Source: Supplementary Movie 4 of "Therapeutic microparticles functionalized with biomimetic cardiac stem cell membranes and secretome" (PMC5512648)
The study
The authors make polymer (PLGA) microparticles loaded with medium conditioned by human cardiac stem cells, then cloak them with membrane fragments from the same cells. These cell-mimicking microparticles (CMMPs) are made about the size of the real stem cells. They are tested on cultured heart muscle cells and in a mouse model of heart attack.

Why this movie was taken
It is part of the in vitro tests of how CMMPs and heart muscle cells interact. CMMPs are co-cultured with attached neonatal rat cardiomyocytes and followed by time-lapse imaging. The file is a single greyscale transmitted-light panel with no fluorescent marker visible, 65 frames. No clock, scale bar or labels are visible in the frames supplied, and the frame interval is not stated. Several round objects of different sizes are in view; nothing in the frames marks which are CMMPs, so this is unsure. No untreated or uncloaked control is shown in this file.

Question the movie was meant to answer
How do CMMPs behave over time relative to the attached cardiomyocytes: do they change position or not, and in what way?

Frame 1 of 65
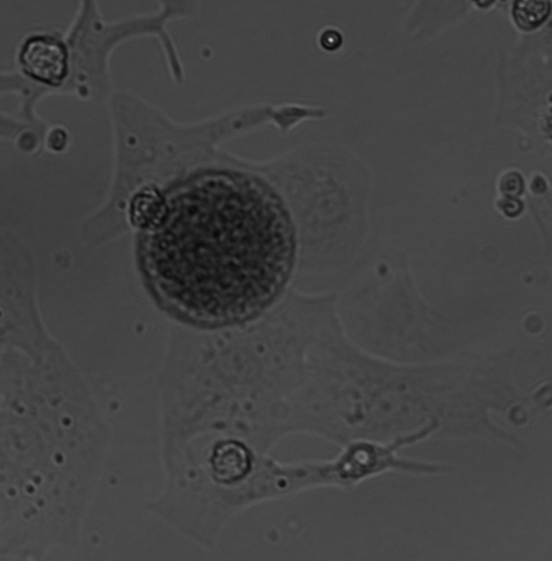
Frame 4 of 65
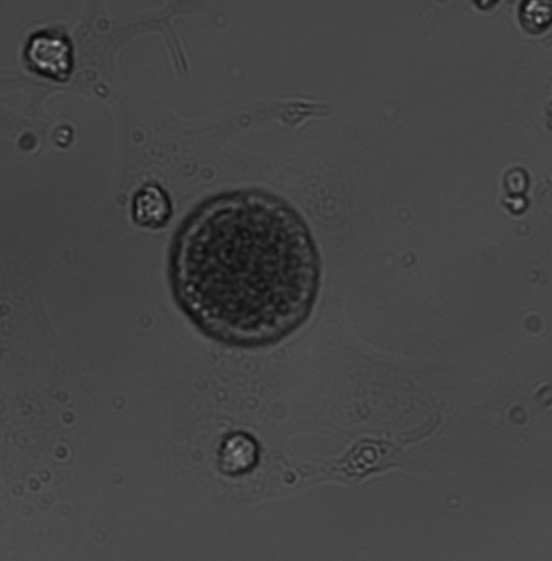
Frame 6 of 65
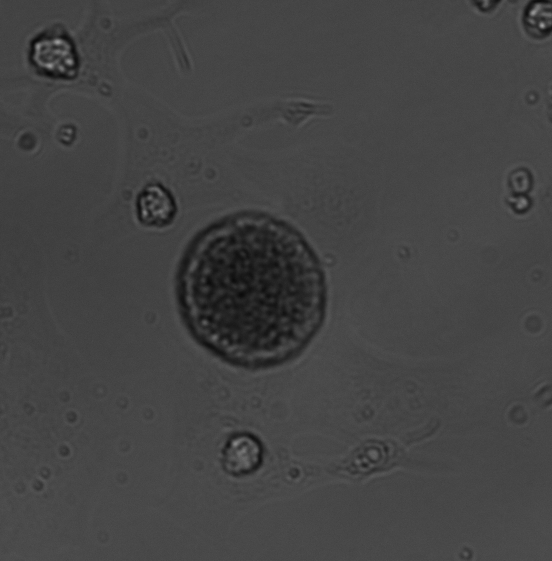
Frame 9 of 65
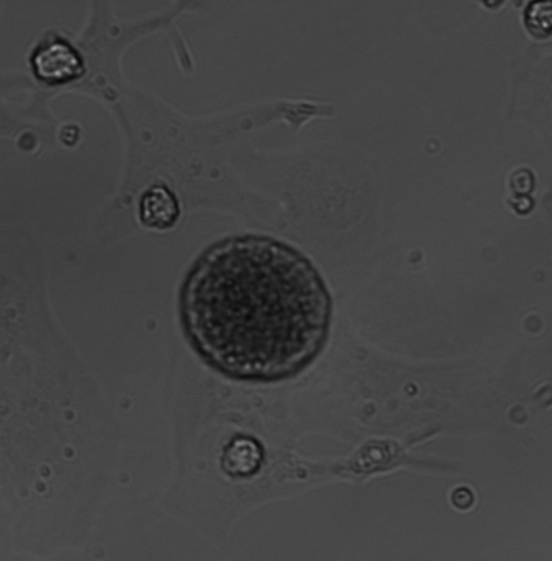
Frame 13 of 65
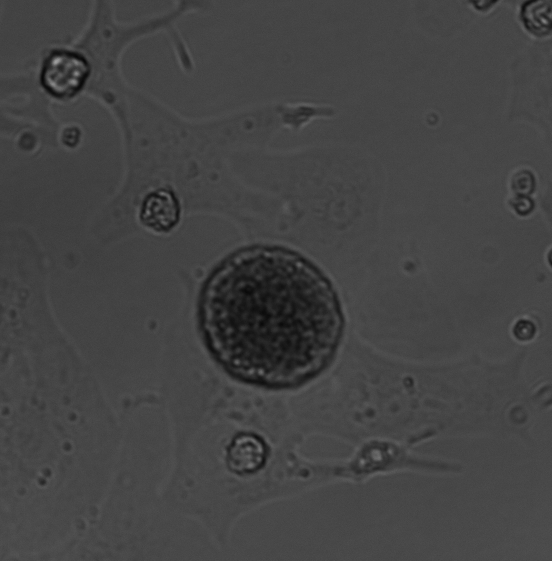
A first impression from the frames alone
The smaller rounded bodies creep slowly inward, partly toward the large sphere. Seen: the notes treat the lower rounded body as nearly fixed, but over the whole movie it creeps most of its own diameter relative to the spindle-shaped cell beside it. It moves almost directly toward the sphere's region and stops at about frame 46. The first upper body moves about one diameter, its companion less, and the body on the branched cell about one diameter with reversals. All have an inward component, while the small pair near the field's edge stays put from about frame 9 until a cell removes it at frame 50. Whole-field drift therefore cannot account for it. Inference: live rounded cells may be crawling, the cell layer may be contracting or flowing inward, or factors released by the sphere may attract cells. With few bodies and only a partly shared direction, coincidence is a serious alternative.

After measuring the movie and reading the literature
Small round cells creep; sphere attraction unproven
All four small round cells shift by about one cell-width, and all four end up a little nearer the big particle's average place, but so many other points in the field fit their paths equally well that one movie cannot show they are drawn to it.

The tests that would decide attraction, a field without a sphere and a long time-lapse with uncloaked particles, do not exist among the paper's movies. The one available comparison, the rolling movie, goes against it: the 1 body beside that particle moves away (separation +33 px), while 2 of 4 others move inward and 2 barely move.

What is seen is that 4 of 4 rounded bodies move, by 34, 44, 55 and 37 px, about one cell diameter each, after correction for drift. The lower body stops near frame 46, as the first reader said. About 10 px of raw rightward motion in frames 1-9 is a field shift with a focus change: the edge pair moves too, while optical dirt does not.

An inward component is also seen. All four end nearer the sphere's average position, and 16 of 18 body-intervals are inward. That is the strongest evidence against my reading. Against random angles it gives P=0.018, chosen after the fact with n=4. But the bodies share a rightward drift, and three of the four lie to the upper left or left, so many targets would do: 40% of field points match the directions as well, 34% match the interval count and 41% the summed travel. In frames 9-47, the stretch with a fixed landmark, 43% match. The sphere is not singled out.

Individual paths differ. Only the lower body is clearly nearer the sphere itself at the end; two are farther because the sphere travels. The branched-cell body reverses 16 px outward in frames 36-46, and the companion heads within 8 degrees of its neighbour. The lower body's largest step, 17 px, begins as the overlapping sphere lifts off. A tug is possible but untested: 12 px came before overlap, and the drift continues after the sphere reverses.

Inward flow of the whole sheet is not seen; tile motion after frame 9 is at most about 5.5 px per interval. Flow of one carrying cell could be missed, and the upper-left sheet does move 5 px right late on.

The best explanation is undirected crawling or carriage, shaped by contacts (about 65%); attraction gets about 12%. Whether the bodies are alive, and what moves them, is untested. The paper's text passages and Fig. 3g,h deal only with the particle, and the supplement and review searches add nothing. The nearest opened paper, on random walks and collisions of adherent cells, already describes this kind of motion. What remains new is only the instance.

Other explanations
(1) Attraction by released factors. For: 4 of 4 net inward, 16 of 18 intervals inward, P=0.018 post hoc. Against: low specificity, B3 reversal, B4 aimed at B2, movie 3 neighbour leaves. Not excluded; probability 0.12.
(2) Inward contraction or flow of the layer. For: shared inward component. Against: after frame 9 tile flow is at most ~5.5 px per interval and shows no inward pattern; averages over mostly static texture could miss flow of one cell. Probability 0.13.
(3) Stage drift or focus explaining everything. Explains ~10 px in frames 1-9. Against: the pair stays fixed to frame 47 while B1 and B2 move 31 and 26 px; in frames 46-65, with no landmark, four tile regions show no common rightward shift. Probability 0.05.
(4) Optical displacement of B1 through the sphere. Against: the new position persists after overlap. Probability 0.02.
(5) Tow of B1 by the sphere at frames 37-41, as a contributor only: 1 of 1 event coincides in time and direction, but B1 drifts ~7 px further after the sphere reverses, and at least 12 px came before overlap. About 0.3 for B1 alone; remaining 0.03 unassigned.

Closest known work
PMC5512648 (passages opened): same movie; reports the sphere only.
PMC3422298 (passages opened), nearest for the best explanation: adherent MDCK cells perform an unbiased persistent random walk and aggregate on collision. Same: undirected motility with contacts. Differs: spread epithelial cells, no particle.
PMC6364505 (passages opened), nearest for contact: randomly moving Dictyostelium drag 10-50 um particles after collision. Differs: the cell moves the particle; amoebae.
PMC5299216 (passages opened): bead bound to fibroblast lamellipodium carried by actin flow. Same: a passenger on a cell surface. Differs: small coated bead.
Searches on attraction to PLGA particles, passenger cells, cardiomyocyte co-culture and secretome chemotaxis gave no closer case in titles and openings. Left as new: only this instance, four rounded bodies beside a CMMP, with no established direction or cause.

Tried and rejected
Whole-frame phase correlation follows the moving sphere, rejected as registration. Back-tracking of 'debrisL', 'granTL', 'ring531' and B4 jumped to other objects; energy-centroid tracking of B4 jumped to B2 before about frame 37, so B4 was read by hand. Marks static during the stage shift are optical dirt and were not used. Automatic tracks of the near body and cluster in movie 3 slipped; eye-read centres were used. No fixed landmark covers frames 48-65; zero drift was assumed there, supported by tile flow with no common direction. Test of random angles alone rejected as too lenient; replaced by comparison with all field points. Tests that could not be run: sphere-free fields, uncloaked or unloaded particles in long time-lapse, viability and particle labels.

